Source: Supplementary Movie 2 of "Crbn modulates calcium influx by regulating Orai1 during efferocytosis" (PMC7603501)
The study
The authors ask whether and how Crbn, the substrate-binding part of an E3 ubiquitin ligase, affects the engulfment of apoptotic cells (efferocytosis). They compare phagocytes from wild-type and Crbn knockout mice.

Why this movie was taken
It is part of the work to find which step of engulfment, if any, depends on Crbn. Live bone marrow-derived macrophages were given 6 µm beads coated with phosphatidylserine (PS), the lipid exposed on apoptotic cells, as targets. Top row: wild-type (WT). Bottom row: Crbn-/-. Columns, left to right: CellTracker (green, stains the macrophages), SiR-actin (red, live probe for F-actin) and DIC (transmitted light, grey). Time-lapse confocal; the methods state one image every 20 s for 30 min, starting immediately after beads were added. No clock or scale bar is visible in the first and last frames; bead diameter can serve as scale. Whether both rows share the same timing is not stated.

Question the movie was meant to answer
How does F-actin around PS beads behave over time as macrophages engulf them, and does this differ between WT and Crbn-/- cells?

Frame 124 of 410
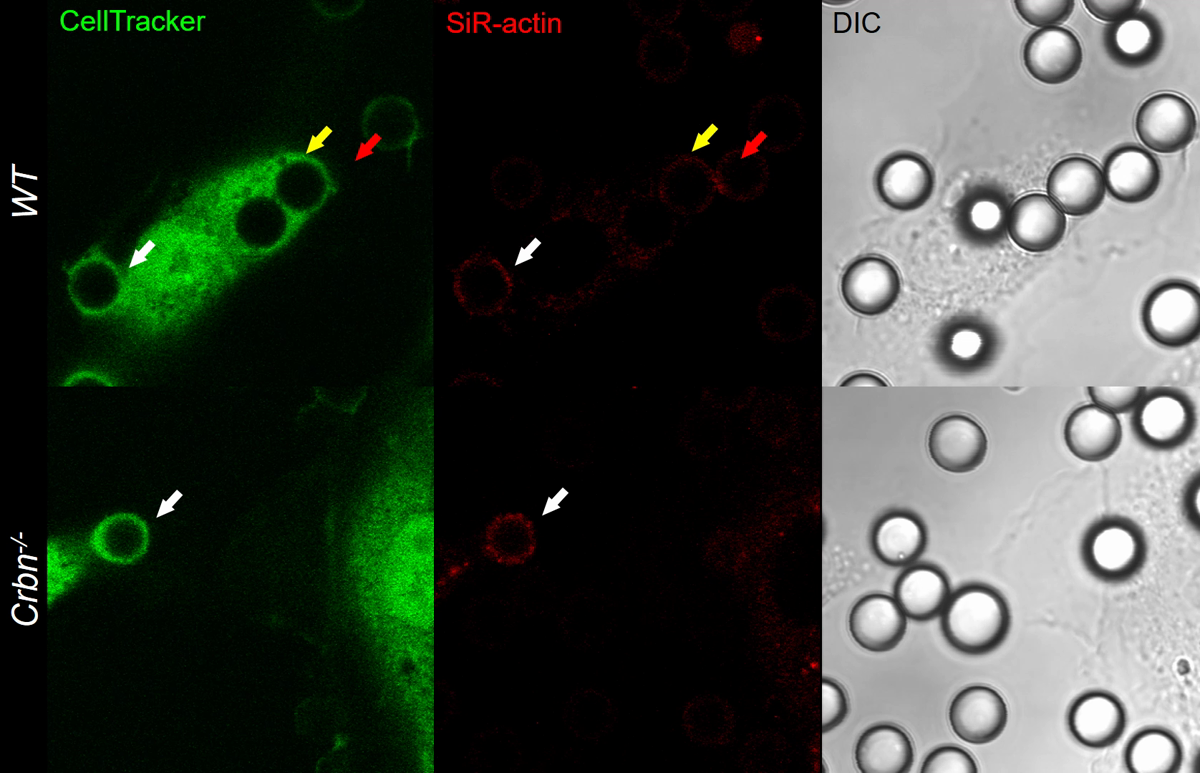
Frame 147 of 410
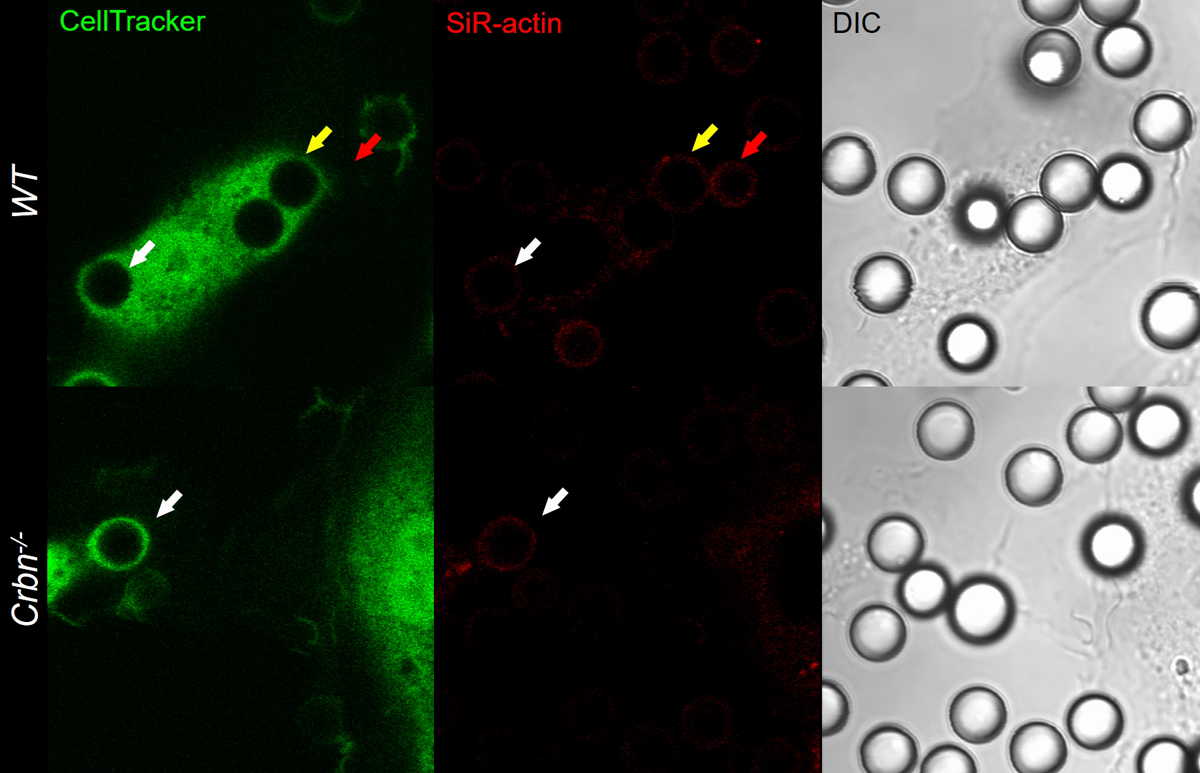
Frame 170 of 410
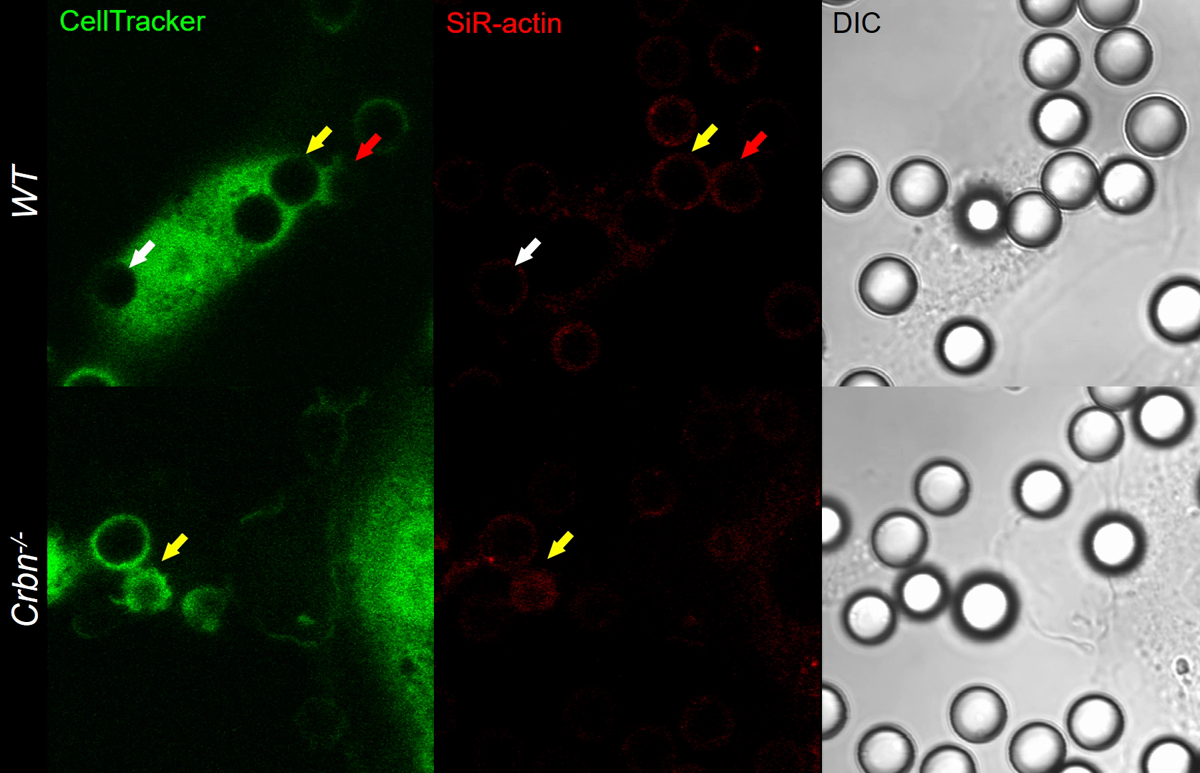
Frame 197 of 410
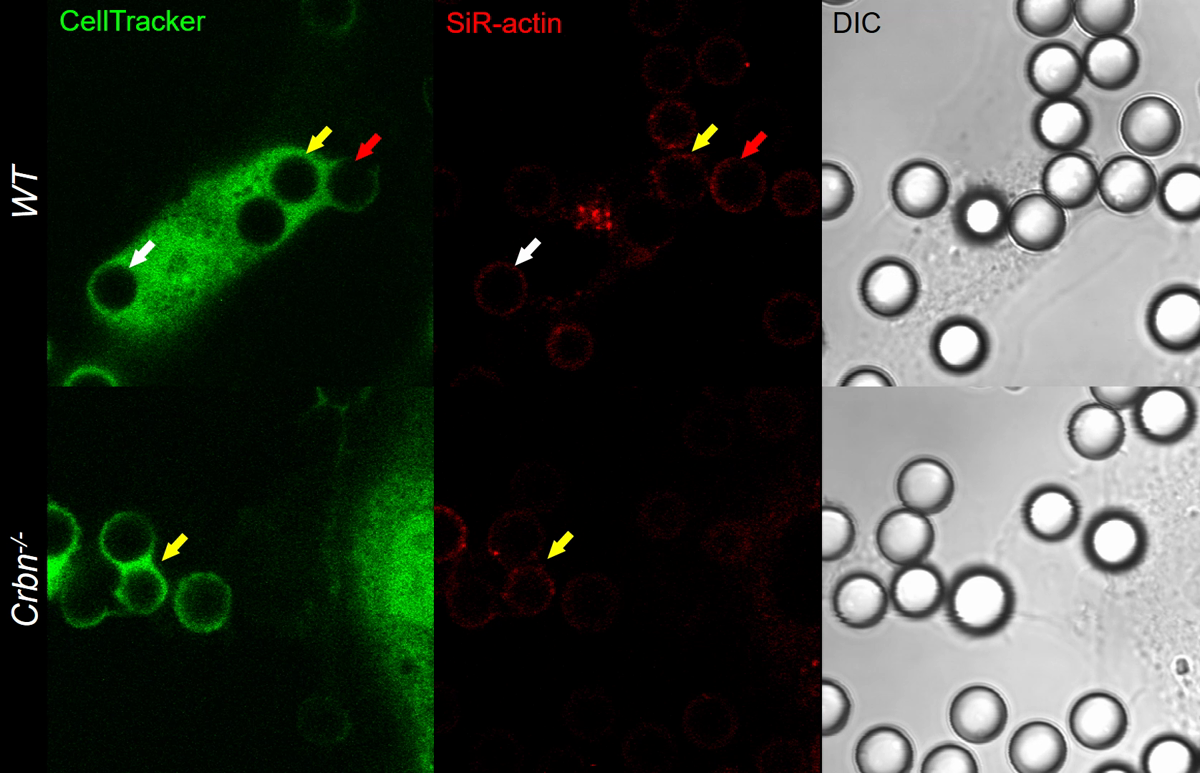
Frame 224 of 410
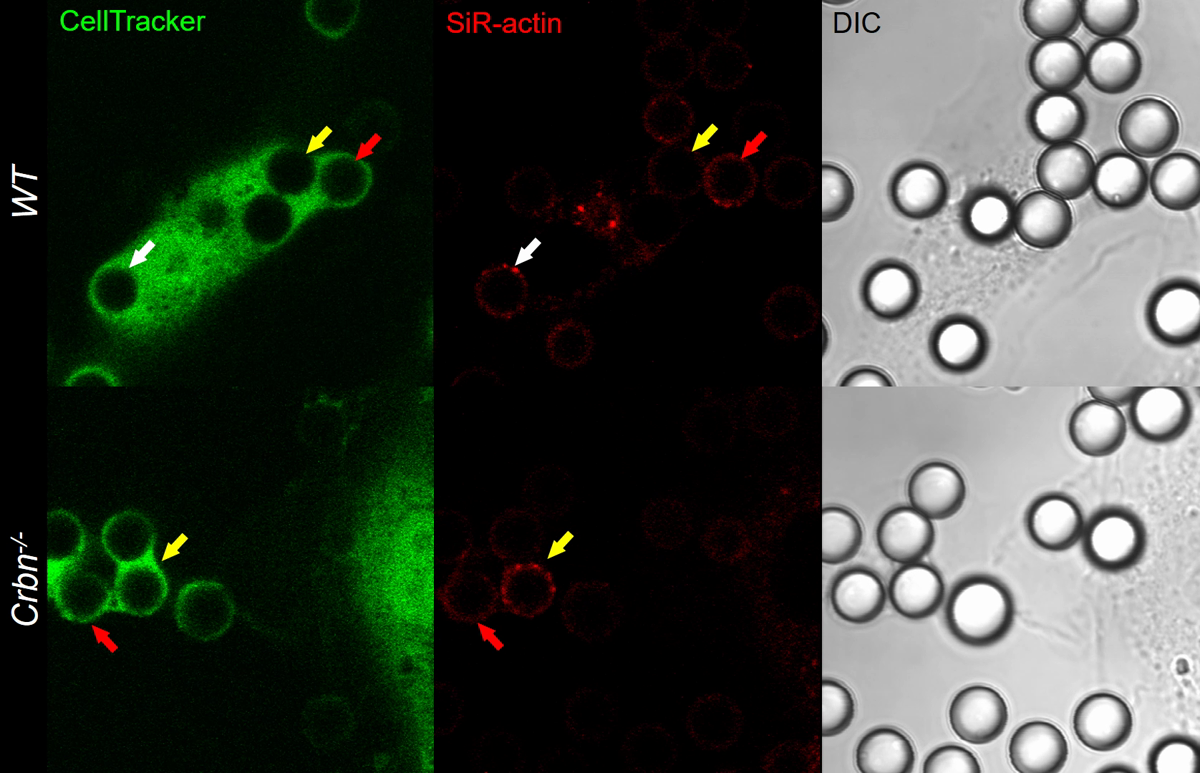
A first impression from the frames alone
Strong F-actin passes from target to target, nearly one at a time. In the frames, the strongest SiR-actin ring moves in order: first bead (peak near 124, dim by 147), second bead (about 163-232), the neighbour toward the field edge (about 232-256), then the large third bead (about 256-290). Each rise roughly overlaps the previous fall, although cytoplasm already surrounds several of these beads. Inference: the cell may have a limited pool of Arp2/3 activators, monomer or membrane, so a new strong cup waits for release by the last one. Staggered arrival is a simpler alternative, but the third bead had a full rim by 197 with little actin until about 250, so arrival alone does not set the order.

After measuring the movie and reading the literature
Actin cups on neighbouring beads peak in turn
In one mutant macrophage the actin coats on five neighbouring beads peaked at different times with some overlap, but the single wild-type cell beside it often had two coated beads at once, and what sets the timing was not tested.

First, the limits. A relay of actin between beads would need many cells, 3D imaging and timed contact. This movie gives one Crbn-/- cell with five beads and one wild-type cell, in a single plane. The other two movies opened have no live actin, and the chance tests disagree.

A macrophage eating a bead builds an F-actin cup that fades as the cup closes. The reader saw cups light up in order and proposed a shared, limited supply.

The order is real. Among 90 true time points, ring actin peaks at frames 124, 229 (earlier peak 183), 242 and 283 for the four named beads, while untouched beads stay flat. A fifth bead peaks at 201, within the second bead's episode. Two beads exceed half of their own maximum in 9 of 90 points, 19 at a 0.3 level and none at 0.7: peaks are separate, flanks overlap.

The wild-type cell overlaps more: 14 of 90 points without one doubtful bead (18 with it), and 9 against 0 at the 0.7 level. Two of its beads rise together at 88-111. This counts against a general rule but is one cell.

What sets the timing? In 4 of 5 beads actin and cytoplasm rise together, as expected of separate local cups. Yet actin leads cytoplasm by 20-40 s, so wrapping cannot be named as the trigger. The large bead had a strong rim over 65% of its edge at 183 while its actin stayed low until about 220, so part of the reader's argument stands: contact alone does not explain its delay. That first shell then thinned to 25-31%, looked separate from the second bead's cytoplasm, and may come from another cell. The third and large beads both waited 5.3 min.

A small fixed pool is disfavoured: summed ring actin rises from a median of 23 with one bead to 69, or 49 without the edge bead. No pool component was measured. Chance tests give p = 0.004 or 0.33 for random starts, 0.10 for permuted lags and 0.02 for random lags. The second bead's dip is mostly shared with its cytoplasm signal, and the first two beads sink through the plane, shaping their peaks.

The source paper shows these beads in Fig. 2c, pools durations in Fig. 2d and total phalloidin in Supplementary Fig. 7; I found no discussion of order. The nearest known work reports one-at-a-time engulfment of IgG beads in 11 macrophages, explained by polarity; microglia behave likewise. What remains new is an actin readout on PS beads in one cell. Staggered order: confirmed. Limited-pool relay: not supported. Cause: untested.

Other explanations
1. Cell-level turn-taking or polarity gating (about 30%). For: C and D wait 5.3 min after first rim; overlap is below random lags (p = 0.02) and published one-at-a-time engulfment exists. Against: permuted lags 0.10; random starts p = 0.004 in a short window that forces overlap, 0.33 in the longer one; WT cell overlaps more. 1 cell.
2. Limited Arp2/3 activators, monomer or membrane (about 6%). Against: summed ring actin is not constant, median 23 (max 44) with A alone and 69 (max 85) at 174-256; without E 49 (max 83). This excludes only a small fixed pool that A would already have filled; single-plane ring brightness is not total F-actin and no pool component was measured. Perturbation (CK-666, two timed beads) cannot be run here.
3. Single confocal plane (about 10% as the main cause; contributes to A and B). Ring radius grows as A (17 to 25 px, 83-138) and B (17 to 26 px, 170-224) sink; C and D are near constant from 215 and 201. No z-stack, so it cannot be closed.
4. Two cells feeding D (about 4%): a thin first shell and a rightward filament at 220-306. Unresolved.
5. Bleaching, display change or splicing: rejected; control beads stable, both rows step at the same frames.

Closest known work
Nearest: PMC13117700 (opened): eight IgG beads touched to one macrophage within 40 s are engulfed one at a time; 53 adjacent events in 11 cells, no start difference below 0.25 min, mean 3.7 min; attachment time does not set priority; explained by whole-cell polarity. Same: serial handling, long-attached bead waiting. Differs: IgG, no actin trace, controlled contact. Left as new here: an actin readout on PS beads in 1 Crbn-/- cell.
PMC9674339 (opened): zebrafish microglia engulf one neuron at a time; doubling centrosomes allows two. Differs: branch choice in vivo.
PMC5380344 (opened): Rac1 rises and falls in each cup, RhoA peaks before closure; the passages read do not test competition.
PMC7603501 (source, opened): F-actin duration per bead, linked to closure.

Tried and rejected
- My own first account, that thick wrapping sets the order: withdrawn, because actin leads CellTracker by 20-40 s in 4 of 5 beads.
- Random starts in frames 79-306, p = 0.004: rejected as evidence, short window forces overlap; 0.33 in the longer window. Permuted lags 0.10, random lags 0.02.
- B's dip as a clean handover to E: not supported, CellTracker falls too.
- A small fixed pool: disfavoured by the sum, but the sum includes edge-cut E and is single-plane.
- WT overlap counts with Cc: inflated by cell actin puncta, so also given without it.
- Tracker positions before a bead arrives are unreliable.

